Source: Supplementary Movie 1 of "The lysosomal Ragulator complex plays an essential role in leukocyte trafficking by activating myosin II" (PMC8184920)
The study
The authors study how lysosomes, and the Lamtor1-containing Ragulator complex on their membrane, relate to leukocyte movement, using mouse bone marrow-derived dendritic cells (BMDCs), other leukocytes and knockout mice.

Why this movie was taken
It is part of the opening description of lysosomes in moving dendritic cells, before Lamtor1 is examined. BMDCs (no knockout is mentioned, so presumably wild type) were labelled with AcidiFluor ORANGE, a dye that fluoresces more in acidic organelles (magenta, lysosomes), and stimulated with LPS for 2 h. They are in 2 mg/ml type I collagen gel, a confined 3D environment, in a Zigmond chamber with the chemokine CCL19 (5 µg/ml). Three panels appear to show the same field: left, magenta dye; middle, transmitted-light view in grey; right, the two merged. Confocal time-lapse, one image per minute; 26 frames, no printed clock. A scale bar is drawn but its length is not stated, nor is the direction of the CCL19 source.

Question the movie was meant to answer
Where are lysosomes within a dendritic cell as it moves through the gel, and does their position change as the cell changes shape?

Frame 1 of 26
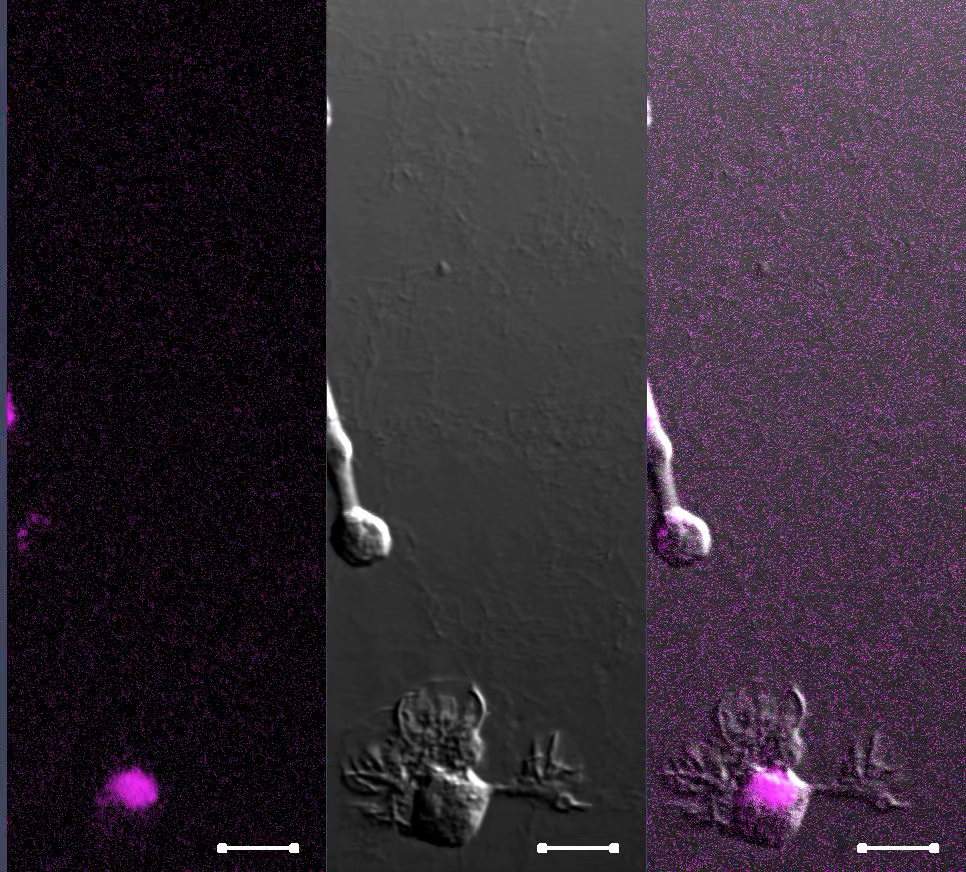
The system is a dendritic cell, activated by LPS, finding its way through a collagen mesh. In other work, LPS drives these cells to raise the CCL19 receptor CCR7 and move in a fast, weakly adhesive way: actin polymerisation extends protrusions into gaps in the matrix, while myosin II contraction brings the body and nucleus along. After 2 h of LPS this cell has probably only begun to mature; in human dendritic cells CCR7 transcripts were already up more than tenfold at 4 h and peaked at 24 h (PMC2841589). Lysosomes, usually gathered around the microtubule-organising centre, are degradative compartments but also signalling platforms and calcium stores, so where they sit could matter for front–rear organisation. AcidiFluor reports acidic organelles, so its brightness reflects acidity as well as lysosome number.

The lower cell is exploring in several directions at once. It spreads thin, ruffled veils and branched processes on three sides of a compact body, including one long arm that ends in fine branches, and no single front has clearly won. Its lysosomes are packed into one dense cluster in the body, close to the base of the broad veil, and the protrusions show almost no signal. The partly visible neighbour is stretched into a thin stalk with a rounded end; that end holds only faint, scattered lysosomes, with a brighter patch further along the cell. One frame cannot tell which way either cell is heading, so front and rear remain unassigned.

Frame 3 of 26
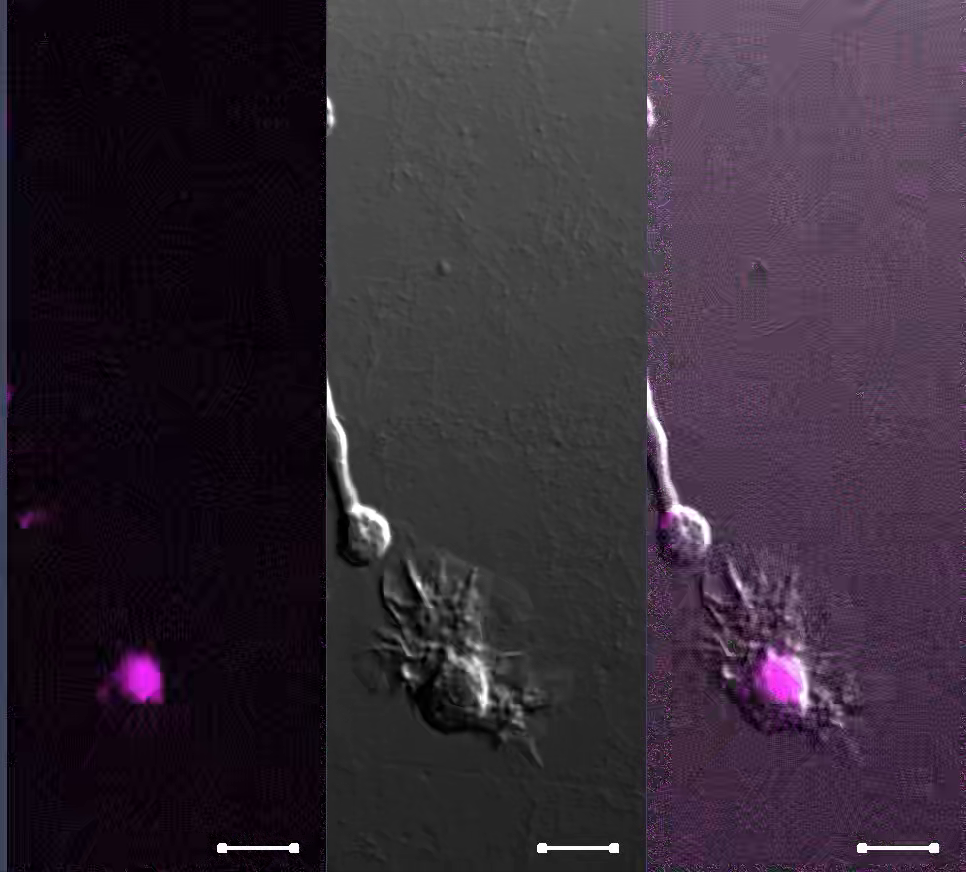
The lower cell has now polarised and moved. The broad veil won out as its front, and the body followed it toward the neighbour by roughly one and a half scale-bar lengths in two minutes, covering more ground in the second minute. As it set off, the cell shortened its long side arm to a knobbed stub, then left only a short ruffled fringe beside the rear. Losing competing protrusions as one front takes over fits actin-driven extension at the veil with myosin II contraction elsewhere, though neither is labelled.

The lysosomes travel with the body as one compact cluster, staying in its front-to-middle part and out of the veil, with a lysosome-poor margin behind. They probably remain gathered near the microtubule-organising centre, so their cell-scale position has changed little so far.

The veil now reaches the neighbour's rounded end, which has barely moved while its stalk thinned; contact is uncertain, and its lysosome signal is too faint to track reliably.

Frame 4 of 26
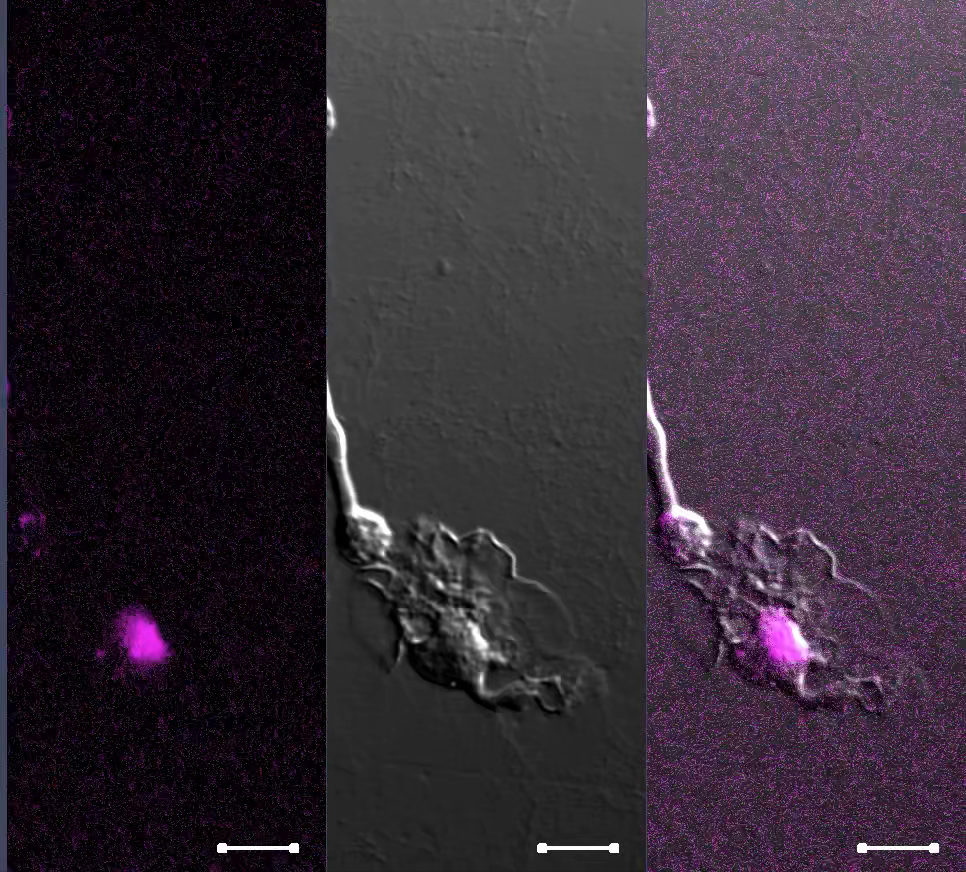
The dendritic cell keeps its main direction but relaxes its polarity, with the body catching up behind a front that is being rebuilt. The body and lysosome cluster advance about half a scale bar, slower than in the preceding minute, while the veil's tip gains less, so the distance between them shrinks. Finger-like ridges give way to a wide, scalloped sheet fanning out to both sides, probably because actin assembly has spread along the margin. The rear fringe also becomes a longer side arm with a looped ruffle at its end, so the veil's "win" was less final than I suggested.

The lysosomes stay in the body, entering neither the fan nor the arm, and keep their lysosome-poor rear margin. Their cluster looks slightly drawn out toward the veil, but compression in the earlier frame makes that uncertain.

The veil's edge now abuts the neighbour's nearly stationary end. Physical obstruction could explain the slowing and sideways spreading, but so could ordinary probing of the matrix.

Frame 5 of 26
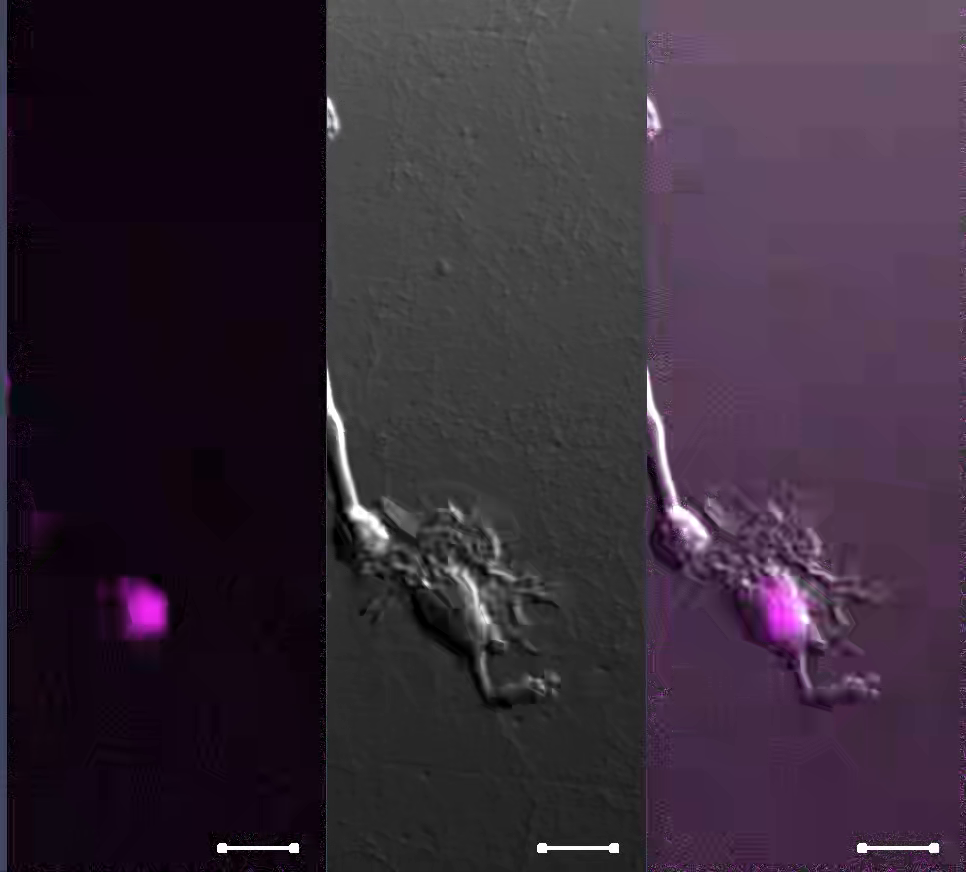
The dendritic cell regains a front–rear axis by drawing in its back. The rear of the body comes forward and narrows into a teardrop, leaving a thin tether that still runs to the bend of the side arm. That bend has hardly moved, so the arm I described as a reviving protrusion now looks more like a trailing tail, probably snagged or weakly held in the collagen. Myosin II contraction at the rear is a likely cause, though tension from the advancing front could stretch it too.

At the front, the scalloped sheet breaks up into crowded ruffles and branched fingers. Its leading margin gains a little ground while the flanks pull in, concentrating protrusion ahead of the body.

The lysosome cluster advances about a third of a scale bar, less than the body's rear, so its lysosome-poor margin narrows. The cluster may therefore sit nearer the back, but heavy compression blurs its edges. The tail and ruffles show no clear signal, and the abutting neighbour stays put.

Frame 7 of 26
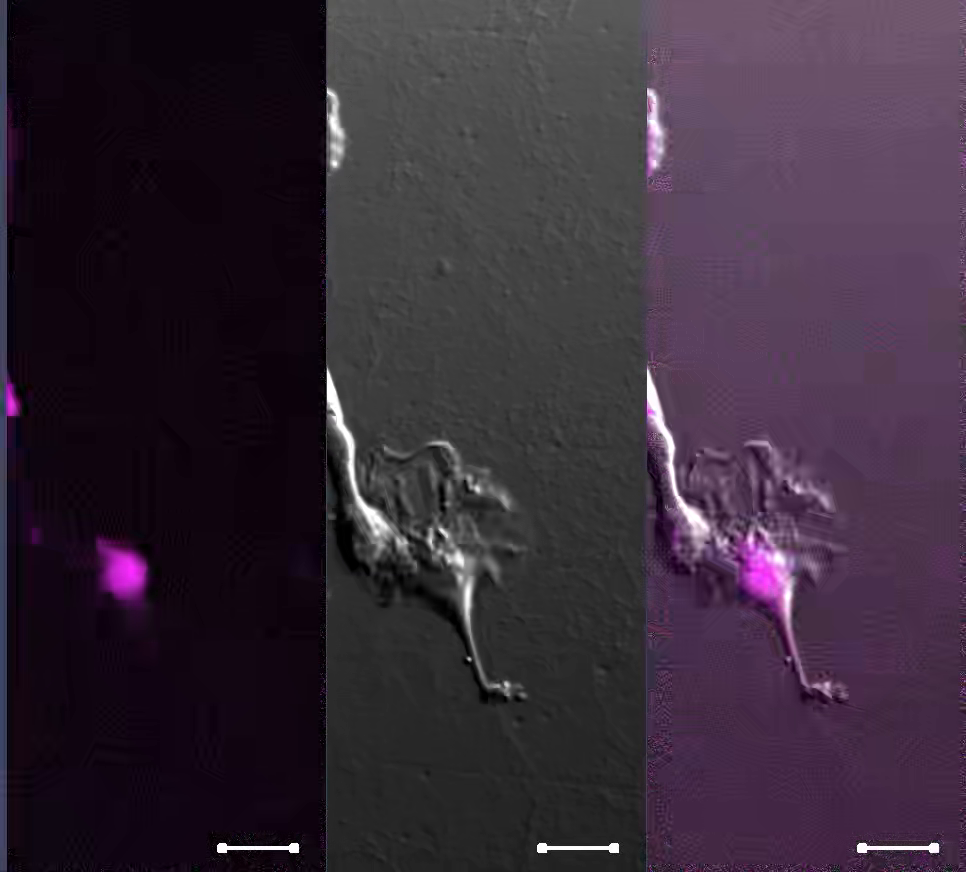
The dendritic cell elongates because its front pushes on faster than its tail lets go. Over two minutes the veil's leading margin gains about three-quarters of a scale bar, spreading alongside the neighbour's stalk and becoming a thin sheet with a smoother, curved edge. The tail's bend barely moves, and its tether roughly doubles in length as the body draws forward. The side arm beyond it shrinks to a small knob, which supports a held, retracting tail rather than a competing front.

The lysosomes advance about half a scale bar, mostly in the second minute, still as one compact cluster. They now fill the body on its tail side, from the base of the veil back to the taper, so the lysosome-poor margin behind them has gone. The cluster has not slipped backward, because it stays about as far behind the leading margin as before. More likely the rear of the body has drained into the tether and been drawn up to it.

Ruffles now crowd the neighbour's quiet rounded end and blur the boundary between the cells; they could belong to either. Its brighter lysosome patch also comes further into view.

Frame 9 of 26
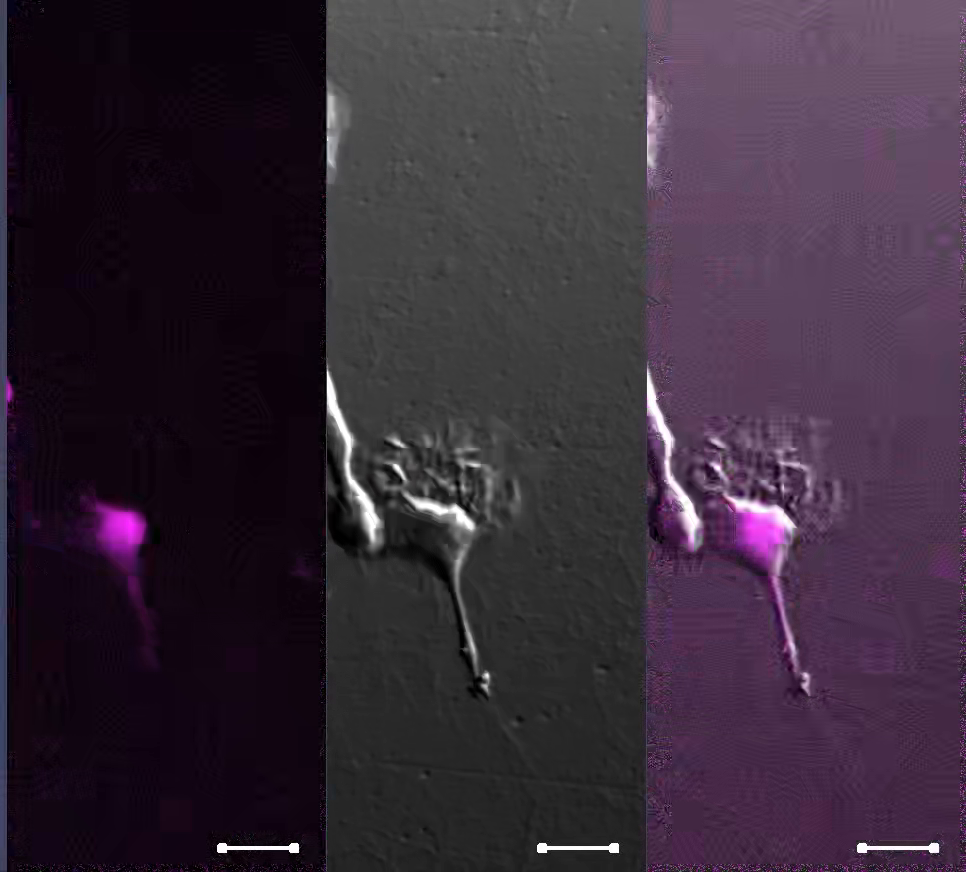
The dendritic cell is in a catch-up phase: its body closes on a front that has almost stopped gaining ground, while the tail still holds. The smooth curved veil crumples into crowded ruffles over both minutes, probably as actin keeps turning over without net extension. The body thickens into a compact wedge with a sharp ridge at the veil's base. At the back, the side foot is drawn in, leaving a straighter tail with a small terminal knob that moves little, so retraction is still incomplete.

The main lysosome cluster advances about half a scale bar and fills much of the compact body. A faint AcidiFluor streak also lengthens from it along most of the tail, suggesting that some acidic organelles occupy the rear, left behind or transported there; single lysosomes are not resolved. The veil remains without clear signal.

The neighbour's end is smooth and distinct again, so the ruffles that crowded it were probably the lower cell's.

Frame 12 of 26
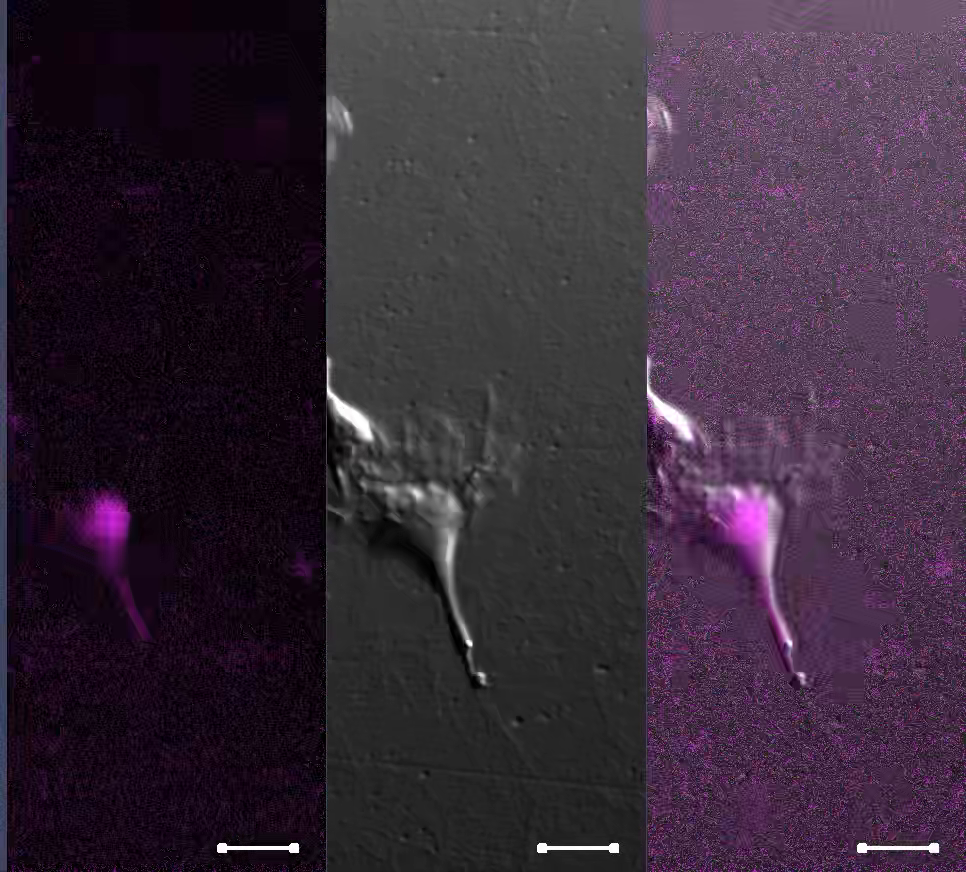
The dendritic cell slows and redirects its protrusive activity toward the neighbour's side. Thin veils remain at the old front, and a slender spike appears there in the last minute, but new ruffles spread most clearly where the neighbour's rounded end had been. That end draws back along its stalk by more than a scale bar, fastest in the middle minute, so it was probably a held tail letting go. The spread into the vacated space favours my obstruction idea, though spontaneous reorientation would look similar, and some ruffles cannot be assigned to one cell.

The body loses its sharp ridge and drains into a longer cone above the tail, whose end is essentially fixed. A held rear may be limiting advance.

The main lysosome cluster shifts only about a quarter of a scale bar, largely toward the new ruffling, and stays in the body. The fainter AcidiFluor streak persists along most of the tail, stopping short of the terminal knob. The rear pool is therefore lasting rather than momentary, while the veils still lack clear signal.

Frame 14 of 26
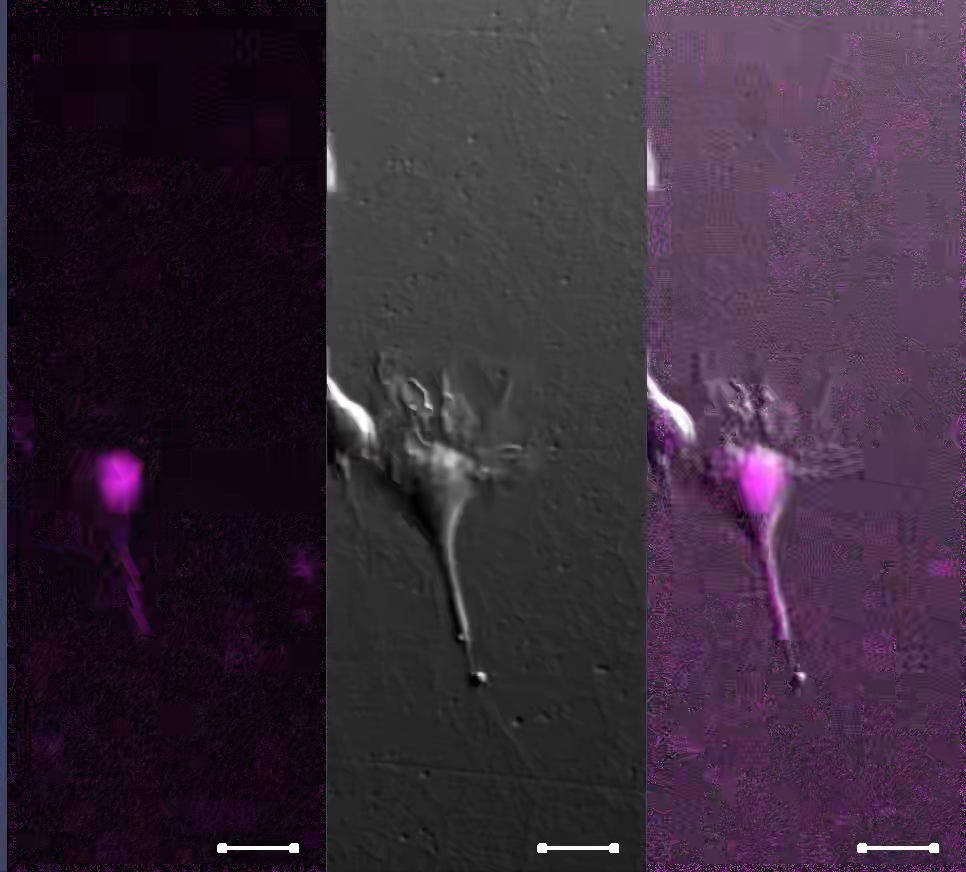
The dendritic cell resumes its original course, so the turn toward the neighbour that I described was brief. Its flank ruffles mostly withdraw, and the front rebuilds as a folded veil, then as looped ruffles and fingers ahead of the body with a fringe on the side away from the neighbour. This fits several short-lived actin protrusions competing until one draws the body in.

The body advances about half a scale bar over two minutes while the tail's knob stays fixed and the tail lengthens and thins. A held rear is therefore less of a brake than I suggested; a thin, compliant tail can apparently stretch while the body moves.

The lysosomes keep pace with the body, moving about equally each minute as a compact, rounded cluster. They now sit in its front-to-middle part, just behind the veil, leaving a dimmer zone toward the tail. The faint tail streak ends where it did before, suggesting that its organelles stay with the held tail, though compression limits this reading.

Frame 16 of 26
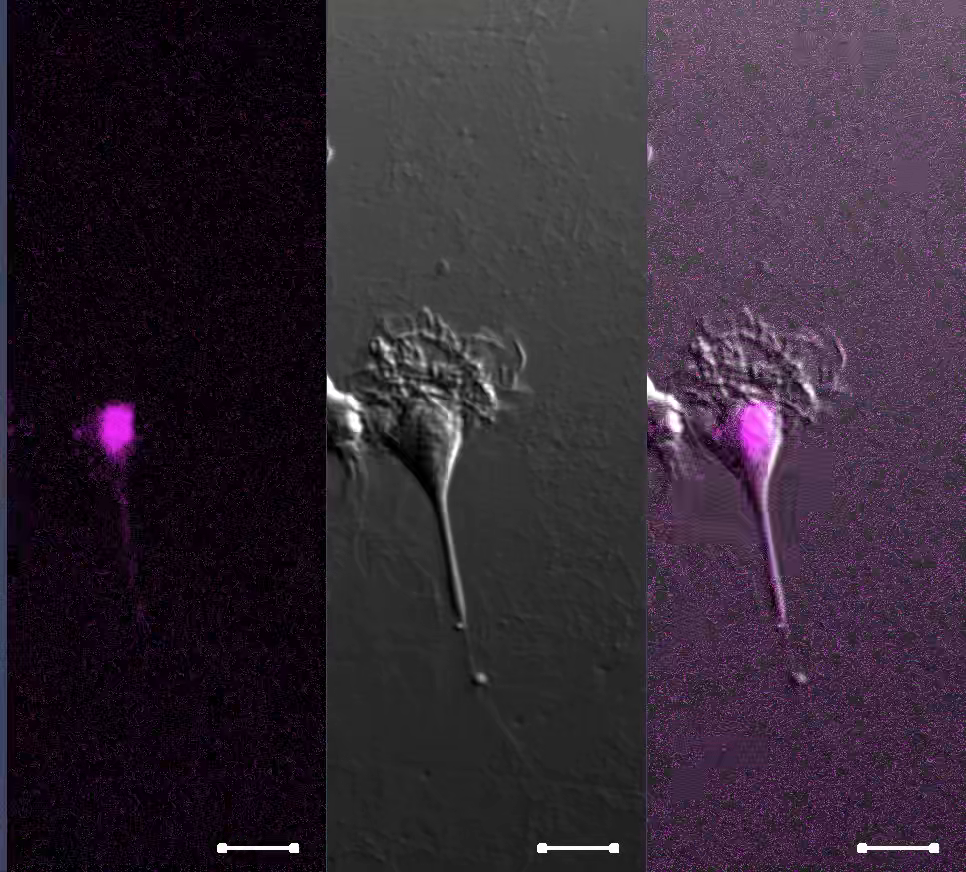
The dendritic cell keeps moving body-first behind its front while starting to empty the end of its tail. The body and its lysosome cluster advance about two-thirds of a scale bar, nearly twice as far in the second minute as in the first, and the front gains about as much. The front is now a broad crown of crowded, folded ruffles, consistent with continuing actin turnover over a wide margin, though heavy compression in earlier frames hid some of this texture.

The terminal knob stays put, but a bead where the thicker tail ends shifts slightly forward, leaving a thinner thread. Cytoplasm is probably withdrawing past a still-anchored tip, so the tail shortens from within as well as stretching.

The cluster sits in the front half of the body, abutting the veil's base, with a few separate AcidiFluor spots toward the neighbour. The faint tail streak still ends near the bead. Thus the main pool is kept near the front, with sparse organelles behind. The neighbour's end retracts slightly further.

